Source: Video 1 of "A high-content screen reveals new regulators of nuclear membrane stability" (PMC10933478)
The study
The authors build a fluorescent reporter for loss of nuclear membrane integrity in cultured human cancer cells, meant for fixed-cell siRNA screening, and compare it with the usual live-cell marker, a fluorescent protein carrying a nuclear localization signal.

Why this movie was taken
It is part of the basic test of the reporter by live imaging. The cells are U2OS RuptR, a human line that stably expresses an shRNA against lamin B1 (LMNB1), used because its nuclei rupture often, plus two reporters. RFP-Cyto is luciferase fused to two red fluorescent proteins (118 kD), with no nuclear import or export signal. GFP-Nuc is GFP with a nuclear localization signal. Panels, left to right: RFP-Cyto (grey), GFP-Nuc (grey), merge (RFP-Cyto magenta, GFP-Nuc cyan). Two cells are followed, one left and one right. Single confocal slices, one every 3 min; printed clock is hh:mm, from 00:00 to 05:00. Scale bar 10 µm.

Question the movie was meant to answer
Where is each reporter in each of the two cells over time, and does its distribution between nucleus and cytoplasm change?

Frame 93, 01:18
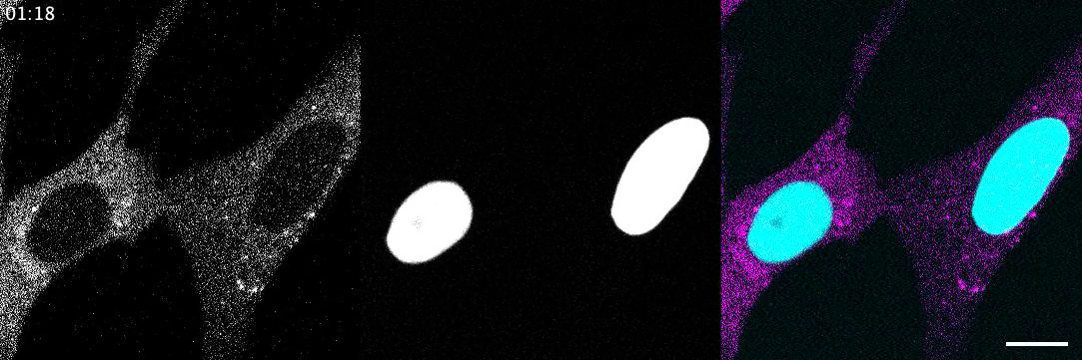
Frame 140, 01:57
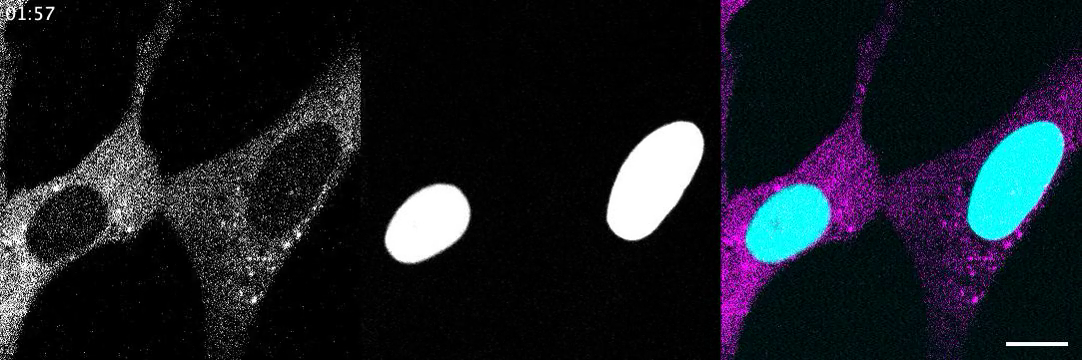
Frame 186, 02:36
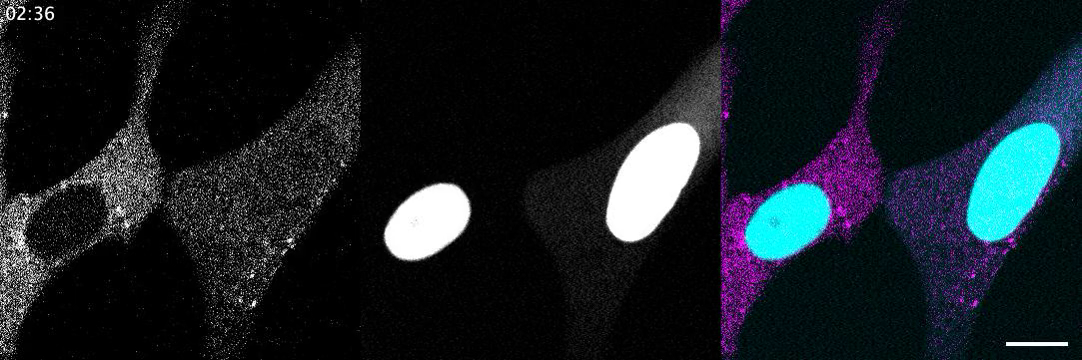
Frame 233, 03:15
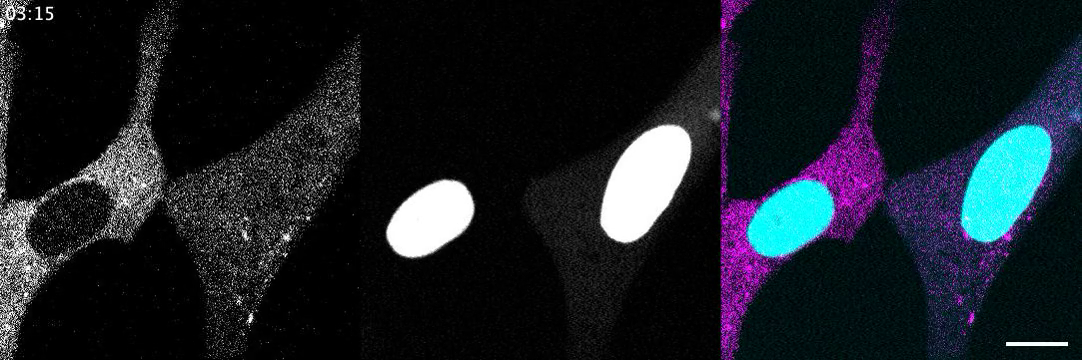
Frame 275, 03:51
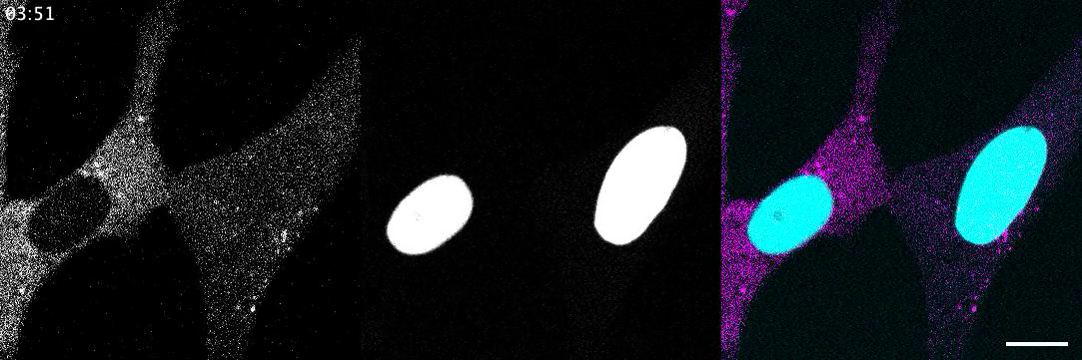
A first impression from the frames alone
The open nucleus keeps most of its GFP-Nuc concentrated while the 118 kD RFP-Cyto nearly equilibrates. Seen: nuclear RFP-Cyto reaches about two-thirds of the cytoplasmic level by 02:30 and nearly nine-tenths by 03:00. GFP-Nuc stays at display saturation in the nucleus and dim grey in the cytoplasm for about 40 min. Known: GFP diffuses faster than a 118 kD protein, so a hole that admits RFP-Cyto should let GFP-Nuc equilibrate at least as quickly if nothing opposed it. Inference: import, and so probably a usable Ran gradient, keeps working across a torn envelope, or much of the GFP-Nuc is bound inside. A rupture would then be a contest between leak and pump, and a weak GFP-Nuc spill could accompany a large opening. Saturation means the retained ratio is only a lower limit.

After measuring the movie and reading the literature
Torn nucleus keeps its imported protein concentrated
In one cell whose nucleus leaked for about 40 minutes, a large cytoplasmic protein nearly evened out across the nucleus while an import-tagged green protein stayed several times more concentrated inside; ongoing import is the likeliest reason but was not tested.

The cause was not tested here: no importin block, Ran sensor, FRAP or unclipped nuclear intensity exists for this movie. What follows is an observation in one cell and the explanation that fits it best.

When the right-hand nucleus tears at 02:27, RFP-Cyto, normally shut out, enters until the nucleus averages 0.86 of the surrounding cytoplasm from 02:39 to 03:06. The left, intact neighbour stays at 0.17-0.19. GFP-Nuc spills out, but only to a ring level of about 37 display units while the nucleus stays saturated, so at least about four times the brightest cytoplasm and seven times the ring. The observation is confirmed. Clipping hides how much was lost: a softer nuclear edge in the torn cell shows some loss, not its size.

The pairing appears in two of three accepted two-reporter ruptures (S1, S5). S3 goes the other way: a slight GFP spill with almost no RFP entry. In S4, the authors' false positive, RFP fills the nucleus over two hours with little GFP spill, so RFP entry is not specific to a tear. In S6 an NLS reporter stays concentrated in two of two torn nuclei, but openness is unknown. In S2, mitotic GFP-Nuc does visibly even out.

The premise needs correcting: GFP-Nuc is drawn as three eGFPs, so it is not much smaller than the 118 kD reporter. Free exchange should still have moved both about equally. For that to leave the nucleus saturated, the cytoplasm would have to be at least about 13 times the nuclear volume using ring GFP, but only 6-9 times in most frames using the brightest cytoplasm. The cell leaves the frame, so passive exchange is disfavoured, not excluded. 

GFP was brighter near the upper pole than to the left, relative to RFP, in 13 of 13 rupture time points, suggesting a continuing source. This evidence is weaker than it first looked: the ratio fell throughout, matched RFP only briefly near 03:21, and rose above it again in 18 of 18 later time points, at low signal and with a second spill at 03:27. GFP cleared with a half-time near 6 min, so import worked afterwards; import during the opening is inferred. I give import against leak about 60%, with binding and flickering openings as the main rivals.

The paper plots a partial GFP fall beside the RFP rise (Fig 1c); its Fig 5b shows that 40 min is a long but observed duration. Robijns et al. 2016 already proposed leakage alongside re-import. What remains new is a same-cell inert protein as a measure of openness, in one clipped movie.

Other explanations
(a) Bound GFP-Nuc fraction as the main cause: about 18%, untested. For: nucleolus-like bright spots in S2 interphase nuclei and strong GFP on telophase chromatin. Against: no strong chromosome signal in mitosis; nuclear level falls about two-fold in unclipped S6 siCTRL, so much of that reporter is mobile.
(b) Brief or flickering opening with a very large starting pool: about 15%. For: second one-frame spill at about 03:27; starting level unknown (edge fits 393-1518); gradient still present after 03:24. Against: ring GFP stays at 34-38 for about 20 min despite a 6-min clearing time, so leak must have continued or recurred. Flickering with import between openings overlaps with the best explanation.
(c) Display clipping hides near-equilibration: about 4%. Against: nucleus >=246, cytoplasm about 65; S2 shows mixing is visible on this kind of display; S6 retention unclipped. Contrast is adjusted and linearity is assumed, so amount lost is unknown.
(d) RFP ratio raised by haze, focus or an entry route other than the tear: about 3%. Left cell unchanged and the rise is in step with the GFP spill, but S4 shows such a rise can occur without one.

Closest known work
Nearest opened: PMC4962089, Robijns et al. 2016 (passages). NLS-reporter ruptures of varying extent, detected at >20% nuclear loss; recovery is described as repair plus re-import, and simultaneous leakage is proposed to slow it. Same: partial loss and leak with import together. Left as new here: an inert 118 kD protein in the same cell as a measure of openness, and the uneven cytoplasmic GFP compared with RFP, in one cell.
PMC10933478 (source; passages): same reporters and partial GFP drop plotted; no such reading found.
PMC11445188 (opened, passages): laser rupture with NLS-RFP as marker; follows repair proteins.
Not opened, seen only as search openings: PMC12715200, PMC8657813, PMC9617480, PMC10940392, PMC12934953. Nine searches made (the earlier draft said ten); non-open work was not covered.

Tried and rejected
Gradient as proof of a steady state: rejected, since the ratio declines through the rupture and stays above RFP in 18 of 18 time points after 03:24. Passive-exchange test as exclusion: weakened, since using the brightest cytoplasm only a ratio of 6-9 is needed in most frames. Absolute nuclear GFP from edge blur: not identifiable. Late gradient values: low signal and a second spill. S6 siCTRL frames 29 and 33: mask spread into cytoplasm, not quoted. First duplicate-frame test failed for memory, redone.

